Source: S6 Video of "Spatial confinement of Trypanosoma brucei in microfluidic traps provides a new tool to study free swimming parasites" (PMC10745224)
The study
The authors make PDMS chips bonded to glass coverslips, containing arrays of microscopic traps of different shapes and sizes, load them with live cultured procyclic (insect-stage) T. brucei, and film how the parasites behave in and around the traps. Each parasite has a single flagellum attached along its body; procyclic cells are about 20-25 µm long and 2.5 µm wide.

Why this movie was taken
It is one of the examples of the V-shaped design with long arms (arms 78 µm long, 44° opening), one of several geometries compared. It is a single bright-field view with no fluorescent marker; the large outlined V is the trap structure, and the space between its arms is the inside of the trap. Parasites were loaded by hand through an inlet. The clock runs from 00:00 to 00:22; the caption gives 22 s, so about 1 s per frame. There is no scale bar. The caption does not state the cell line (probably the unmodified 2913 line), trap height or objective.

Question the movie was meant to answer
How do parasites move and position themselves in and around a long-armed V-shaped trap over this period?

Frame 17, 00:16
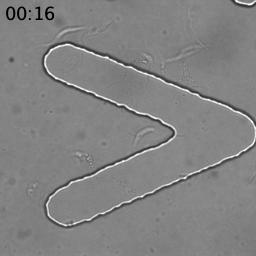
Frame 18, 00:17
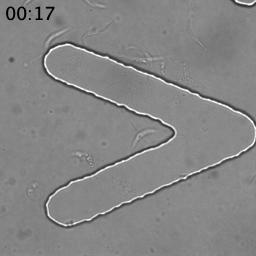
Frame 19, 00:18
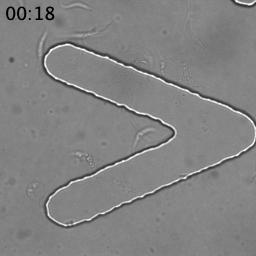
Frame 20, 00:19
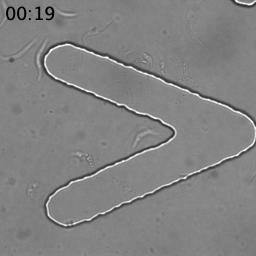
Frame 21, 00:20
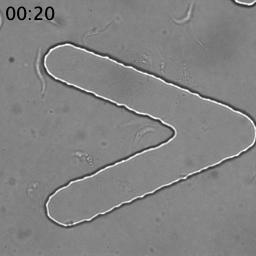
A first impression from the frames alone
Two cells meet the same convex arm tip with opposite outcomes: the slow one hugs it, the fast one shoots past. Seen: from 00:16 to 00:20 the slow parasite stays within a few micrometres of the rounded end and turns through roughly a right angle or more, keeping its bow matched to the wall, although the tip's radius of curvature is smaller than the body length. At 00:18-00:19 another body, if correctly linked, passes the same tip in one large step and does not curve round. Known: elongated microswimmers near walls can be guided by contact and hydrodynamic forces, and tight convex curvature usually favours leaving the wall. Inference: guidance round a tip may depend on speed, beat mode or approach angle, so slow flagellum-first cells might be delivered into a V trap while fast ones are filtered out. With one cell in each class this is only a hypothesis.

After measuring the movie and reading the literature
One parasite rounds a post tip; another passes
In this film one slow trypanosome (1 of 1 tracked close to the tip) turns about a right angle around the rounded end of a trap arm, while one faster cell passes farther out and turns less, a contrast that cannot be assigned to speed because the two cells also differ in distance and approach.

The claim that speed sorts cells at the tip could not be tested: there is one slow cell, one fast cell, one frame per second, and no depth information. What stands is one event.

A procyclic trypanosome is longer than the radius of the rounded arm end. The slow cell was tracked on a stationary field. Its course was near straight for about seven seconds; as its leading, thinner end reached the tip it turned about 90 degrees in five seconds, its centre sweeping about 126 degrees round the tip centre at 23-29 pixels, with a gap of 3-5 pixels, roughly 1-2 micrometres (scale inferred). Turn and closeness are confirmed, 1 of 1. Trap entry is not: in the last frame the body points into the mouth, away from the inner wall, and the film ends.

Several measurements cut against a simple reading. The bow was not made by the wall: the body bent the same way, as strongly or more, while 8-38 pixels away, and its axis had begun rotating at an 8 pixel gap. The fast cell did curve: after running parallel to the outer wall it bent 27-36 degrees in the direction of the tip, with recorded gaps of 8 pixels before the end cap and 17 beyond it. Its link relies on steps longer than its body. A third, fairly fast cell came within 4-7 pixels of the straight outer wall and swung off it, so closeness alone does not hold a cell, and leaving is not special to tips. The fast cell's axis also turned 43 degrees in a second at least 16 pixels from any wall, so spontaneous turning remains a serious rival (about 28%).

Contact or near contact against a wider pass is the likeliest account (about 50%), but touching was not resolved. The nearest known result is Paramecium at pillars: sliding and tangential departure on contact, mere deflection without it. Bloodstream trypanosomes fit their bodies round 8 micrometre PDMS pillars; tsetse-stage forms keep straight paths along walls. What is left as new is one measured turn by one procyclic cell at one isolated tip.

The source paper counts contact away from the corner (18.1%) and unsuccessful approaches (19.9%), but in what I read does not measure turning at tips. It finds corner interaction dominant whether or not the flagellum led, and its poorly moving mutant enters less; neither supports a filter for slow flagellum-first cells. No repeat was possible in five other movies.

Verdict: a genuine single tip-rounding event; the cause is untested and speed sorting unsupported. Fast imaging of many tip passages, with depth, would settle it.

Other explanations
1. Spontaneous turn by an already bent cell passing the tip, about 28%. FOR: bow of the same sense before arrival; axis rotation begun at an 8 px gap; fast cell's axis turned 43 deg in 1 s (frames 16-17) at least 16 px from any wall (1 event). AGAINST: course near straight over frames 11-18 despite the bow; then a near-constant radius about the tip centre.

2. Speed-dependent guidance (the reader's), about 12%. FOR: speeds differ about 3-6 fold and the slower cell turned more (1 versus 1); the fairly fast cell of frames 8-11 (6-13 um/s) also left a wall. AGAINST: confounded with gap, approach course, depth and beat mode; the fast cell also turned toward the tip; the frames 8-11 cell left a STRAIGHT wall (courses -153, -135 vs about -159 deg) while slowing, so this is not a tip effect.

3. Mis-linked fast body, so no second tip encounter to compare, about 10%. FOR: steps longer than the body, three bodies in the upper left at frames 19-20. AGAINST: smallest-displacement assignment favours the link.

4. Stage drift: excluded. Bulk flow carrying the cells: unlikely, since bodies present together move in different directions and at different speeds.

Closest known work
NEAREST: PMC10206458 (opened): Paramecium at cylindrical pillars; on contact it aligns, slides and leaves tangentially whatever the incoming angle; without contact it is linearly deflected; said to resemble Chlamydomonas. Same: contact versus near-miss outcomes at convex obstacles. Differs: ciliate, pillars much larger, no comparison of speed classes in the passages read.
PMC3499580 (opened): bloodstream T. brucei in PDMS pillar arrays; cell shape adapts around 8 um pillars; cells reverse in tight arrays. Same: trypanosomes bending round convex PDMS posts of comparable size. Differs: dense arrays, bloodstream form, no single-tip turning statistics found.
PMC5570225 (opened): tsetse-stage trypanosomes swim near walls; procyclic to mesocyclic forms go straight, hardly changed by contact with the peritrophic matrix. Differs: no convex artificial wall; if anything it predicts less turning.
PMC4448824 (opened): model of sperm at a backstep, hydrodynamic scattering 5-10 deg. Differs: sperm, theory.
PMC4876399 (opened): bull sperm in corners; passages found gave nothing on convex tips.
PMC6336149 (abstract only): model circle swimmers follow obstacle surfaces.
LEFT AS NEW: one procyclic cell, one isolated tip, one measured turn.

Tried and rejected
First segmentation failed because the trap outline leaves the frame at the apex; redone with a closed trap mask and ridge detection. Both axis measures give a total turn of roughly 80-90 deg. Turning against speed could not be tested: one cell per class. Repeat across movies failed for lack of time sampling. 'Bow imposed by the wall' rejected: it precedes arrival. Stage shift and duplicated frames excluded. No systematic free-medium turning rate was computed. One guessed paper id was unavailable.

